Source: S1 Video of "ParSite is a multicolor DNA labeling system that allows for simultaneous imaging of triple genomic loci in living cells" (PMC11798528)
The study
The authors engineer variants of the Thermus thermophilus ParB protein and its short ParS DNA target. ParS copies are inserted at chosen places in the genome of human U2OS cells, and tagged ParB proteins that bind them mark those places in living cells.

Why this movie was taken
To follow the two ends of one gene, APP (290 kb, chromosome 21, actively transcribed), over time. The cell line carries 8 ParSc copies 12 kb upstream of the gene (S3, promoter region) and 8 ParSm copies 12 kb downstream (S4, terminator region). Green is S3, labelled by TtParB-SNAP; red is S4, labelled by TtParBm-HaloTag. The colours are display colours. Widefield live imaging of z-stacks (200 nm steps); representative images were deconvolved and projected. One cropped 50 × 50 pixel view, 8 frames, 1 min apart; the caption gives 8 min in total. No clock is printed. Scale bar 1 µm.

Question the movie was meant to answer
How do the positions of the promoter and terminator regions of APP relative to each other behave over several minutes in a living cell?

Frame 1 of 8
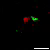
The two ends of one APP gene copy are being followed in a living U2OS nucleus. TtParB-SNAP binds eight ParSc copies just upstream of the promoter, and TtParBm-HaloTag binds eight ParSm copies just downstream of the terminator, so each protein cluster reports where its end of the gene lies. The DNA between them, roughly 314 kb, would be about 100 µm long if stretched bare. In the nucleus it is wrapped on nucleosomes and folded into a flexible chromatin fibre. From other work, such fibres are jostled by thermal and ATP-dependent forces, while cohesin loops, transcription and contacts with neighbouring chromatin can draw sites together or restrain them. The movie asks whether the two ends hold a fixed spacing or keep rearranging over minutes.

At the start the ends are clearly apart: the promoter and terminator clusters sit side by side about 0.6 µm from centre to centre in projection, so the gene is heavily compacted, yet its ends are not in contact. Depth is collapsed, so the true distance could be larger. The promoter cluster is elongated, possibly from movement during the z-stack or from replicated sister copies, but deconvolution could also shape it. The scattered weak specks are probably unbound ParB or noise. Transcription itself is not reported here.

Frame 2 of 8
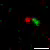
Over this minute the two ends of APP reorient more than they approach: the promoter cluster swings by very roughly 15° around the terminator cluster, while their centres stay about 0.6 µm apart in projection. Both clusters also shift the same way by about 0.1 µm, which probably reflects movement of the whole nucleus, the surrounding chromatin or the stage. That shared part says nothing about the gene's folding. The remaining relative displacement, roughly 0.15 µm, is what a flexible, crowded fibre jostled by thermal and ATP-dependent forces could produce in a minute, though it is only two or three pixels and one step cannot show a trend.

The promoter cluster is again elongated, now obliquely, with its near tip almost meeting the terminator signal. Blur could bridge that gap, so this is not evidence of contact. Elongation in two successive frames makes a one-off movement during the z-stack less likely, but replicated sister copies, a stretched array and deconvolution all remain possible.

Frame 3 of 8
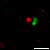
The two ends of APP have drawn closer: the promoter and terminator clusters are now about 0.4 µm apart in projection, down from roughly 0.55 µm. Each moved toward the other by 0.05 to 0.1 µm, so drift of the nucleus or stage cannot explain the change. The intervening chromatin probably refolded under thermal and ATP-dependent jostling. Cohesin loop extrusion alone is an unlikely cause at this speed. In other human cells it shortens the free DNA between loop anchors by only about 4 to 10 kb per minute on average (PMC12695666), whereas a flexible chain closing by this much would need about half of the 314 kb taken up. A tilt of the gene into depth would look the same. The clusters still do not overlap.

The promoter cluster stays elongated, about 0.5 µm long, but its long axis has turned from oblique to nearly upright. A fixed optical distortion would not turn like this, and the terminator cluster remains compact, which makes blur from whole-nucleus movement less likely. Loosely paired sister copies or a flexible array remain possible, though noise amplified by deconvolution could also reshape it.

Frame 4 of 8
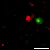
The two ends of APP have sprung apart again: the promoter and terminator clusters now lie about 0.7 µm apart in projection, up from about 0.4 µm and the widest spacing so far. The terminator cluster moved less than 0.1 µm while the promoter cluster moved nearly 0.3 µm away, so shared drift cannot explain the change. The earlier approach was therefore not a lasting contact. A flexible fibre relaxing and being jostled could account for both steps, since loci in other living nuclei wander a few tenths of a micrometre per minute. Release of a cohesin loop, or a tilt of the gene out of depth, would look similar.

The promoter cluster has become rounder, so its elongation was not a fixed feature. That fits a flexible array or sister copies now overlapping in projection, but also deconvolution noise. A speck of terminator-channel signal inside it resembles the isolated specks elsewhere, so it is probably background, not contact between the ends.

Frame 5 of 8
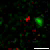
The two ends of APP stay apart this minute, so the extended arrangement reached in the previous step has lasted for at least two time points. The promoter and terminator clusters lie about 0.75 µm apart in projection, a change of only about 0.06 µm from before and too small to call further separation. After two large steps, in and then out, this small one fits irregular wandering of a flexible fibre. A temporary restraint by neighbouring chromatin is also possible, and movement in depth would be missed.

The terminator cluster is smaller and carries roughly half its signal of a minute ago, when it was at its brightest so far. So abrupt a drop, with no decline leading up to it, does not look like gradual bleaching; weak signal, focus or display scaling is likelier, and loss of ParBm or ParS copies need not be invoked. The promoter cluster looks broader and oblique again, but specks in its channel have risen everywhere, so display scaling or deconvolution may exaggerate its size. The terminator-channel speck within it has gone, supporting the earlier reading of background.

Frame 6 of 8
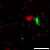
The two ends of APP have moved back toward each other, so the extended arrangement of the last two time points was also temporary. The promoter and terminator clusters are now about 0.55 µm apart in projection, down from about 0.75 µm and close to the starting spacing. The promoter cluster shifted inward by about 0.15 µm and the terminator cluster by about 0.1 µm in the opposite direction, which shared drift cannot produce. Closing, opening and closing again fits a flexible fibre wandering around a typical spacing better than steady reeling-in by cohesin, though brief loops or tilting into depth remain possible. The clusters still do not clearly overlap.

The terminator cluster is broad again, with its signal restored, so its array had kept its ParBm; noise, focus or display scaling explains its brief shrinkage. The promoter cluster is again narrow and elongated as its channel's background specks fade, supporting the view that its earlier breadth was exaggerated.

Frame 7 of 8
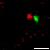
The two ends of APP have drawn closer for a second minute, returning to about the spacing of their first approach. The promoter and terminator clusters are now roughly 0.45 µm apart in projection, down from about 0.55 µm. Both moved the same way by about 0.1 µm, probably carried by the nucleus, surrounding chromatin or stage, but the promoter cluster also moved toward the terminator. Part of the approach reflects the clusters losing their dim outer edges; their brightest parts closed by only about 0.05 µm, so this step is near the limit of what can be measured.

Two inward steps in a row suit a directed pull such as loop extrusion by cohesin, but the pace does not. A flexible chain shrinking from about 0.75 to 0.45 µm would need about two thirds of the intervening 314 kb taken up in two minutes, whereas anchors in other human cells close at about 4 to 10 kb per minute on average (PMC12695666). Chance refolding of a flexible fibre suffices, extrusion could at most add to it, and tilt into depth remains possible. The facing edges nearly meet, but at this resolution that does not show molecular contact. The promoter cluster is also shorter, again showing that its elongation varies.

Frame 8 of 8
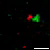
The two ends of APP hold their closer arrangement this minute: the promoter and terminator clusters remain 0.4 to 0.45 µm apart in projection, with any change in their centres well below 0.1 µm. The inward movement of the previous two minutes has therefore paused without bringing the centres together. The pause is not evidence of a closed loop. In mouse stem cells, the cohesin-assisted close state of two loci 150 kb apart has labels only about 0.15 µm apart (PMC9729113), and flattening can only make the present ends look nearer than they are. A partly extruded fibre or chance lingering of a flexible one fits, and two time points cannot separate them.

The promoter cluster has broadened to about 0.5 µm and become lobed and more even in brightness, so its edge now abuts the terminator cluster. That is spreading of signal, not contact between the ends. Sister copies or a loosened array could spread it, but noise, focus or deconvolution could too. The terminator's two bright points are too close to resolve as separate copies.

Across the movie, the ends ranged between about 0.4 and 0.8 µm, closing, opening and closing again. This gene copy thus stayed compact but kept rearranging, with no clear sustained merging of its ends. One allele in projection cannot reveal the mechanism or transcription's role.

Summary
TtParB-SNAP and TtParBm-HaloTag bind their ParS arrays and mark the promoter and terminator regions of one APP copy, so their separation reports how the roughly 314 kb of chromatin between them is folded. That fibre is flexible. From other work, thermal and ATP-dependent forces keep it moving, while cohesin loops, transcription and neighbouring chromatin can draw sites together or restrain them.

Counting frame 1 as 0 min, the ends began just under 0.6 µm apart in projection, closed to about 0.4 µm by 2 min, and reopened to 0.7 µm at 3 min and about 0.75 µm at 4 min. They closed to about 0.55 µm at 5 min and 0.45 µm at 6 min, then stayed at 0.4 to 0.45 µm at 7 min. The gene stayed compact throughout without settling at one spacing. Irregular wandering of a constrained fibre explains this simply. Cohesin extrusion alone is probably too slow for the large closing steps: in other human cells it takes up only about 4 to 10 kb per minute on average (PMC12695666). Loops could still set the typical spacing, and tilt into depth could contribute. The promoter cluster also changed shape repeatedly.

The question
The two ends of APP stay near each other but do not keep a fixed distance. Their projected separation varies about twofold, from 0.4 to nearly 0.8 µm, and changes by up to 0.3 µm within a minute. Frames 1, 3, 5, 6 and 8 show the sequence: intermediate, close, far, intermediate, close. The ends often moved relative to each other, so shared drift cannot account for it. They never clearly merged, although the signals abut in frame 8. In fixed-time measurements of another long gene in U2OS cells, MSI2 (423 kb), the two ends lay 0.04 to 0.76 µm apart across cells (PMC11109969), so this one APP copy covered the upper half of a comparable range within minutes.

Measurement error is unlikely to explain the large changes. In the paper's companion recordings of other locus pairs, taken over 11 frames, the spacing measured the same way stayed nearly fixed, at 0.57 µm with a spread of 0.02 to 0.03 µm in one and 0.65 µm with a spread of about 0.03 µm in the other, against 0.13 µm for APP. Two labels on a single locus sat about 0.06 µm apart. Those are other loci and labels, so they gauge the method rather than act as a matched control.

The movie answers the question partly. The large changes are clear, but steps below about 0.1 µm are not, especially for the coarser terminator signal. One gene copy, eight time points and flattened depth cannot show what is typical, what happens between frames or what drives the movement.

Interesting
1. The line from terminator to promoter kept a similar direction, within roughly 25°, while its length changed twofold. Surrounding chromatin may hold the gene's overall orientation longer than its spacing. Confidence is low: sideways wander (0.07 µm) was about half that along the line (0.13 µm), a difference that eight time points cannot distinguish from chance. Three-dimensional tracking of many alleles could compare how quickly direction and length lose memory.

2. The promoter cluster was elongated, about twice as long as wide, in frames 1, 3 and 6, but broad and lobed in frame 8. Loosely paired sister copies or a flexible array could explain this. The bright C3 repeat cluster in the companion recordings kept a steady, nearly round shape, so such changes are not inevitable, but it is a brighter target. Confidence is low, because noise and deconvolution also alter shape. Raw stacks, a replication marker and swapped tags would test it.

3. The promoter end made most of the large opening step between frames 3 and 4, moving nearly 0.3 µm while the terminator moved less than 0.1 µm. The ends may be restrained unequally, perhaps by local contacts or transcription. Confidence is low, as this is one step without a nuclear reference. Tracking both ends against a third locus, with and without transcription inhibition or cohesin depletion, would test it.

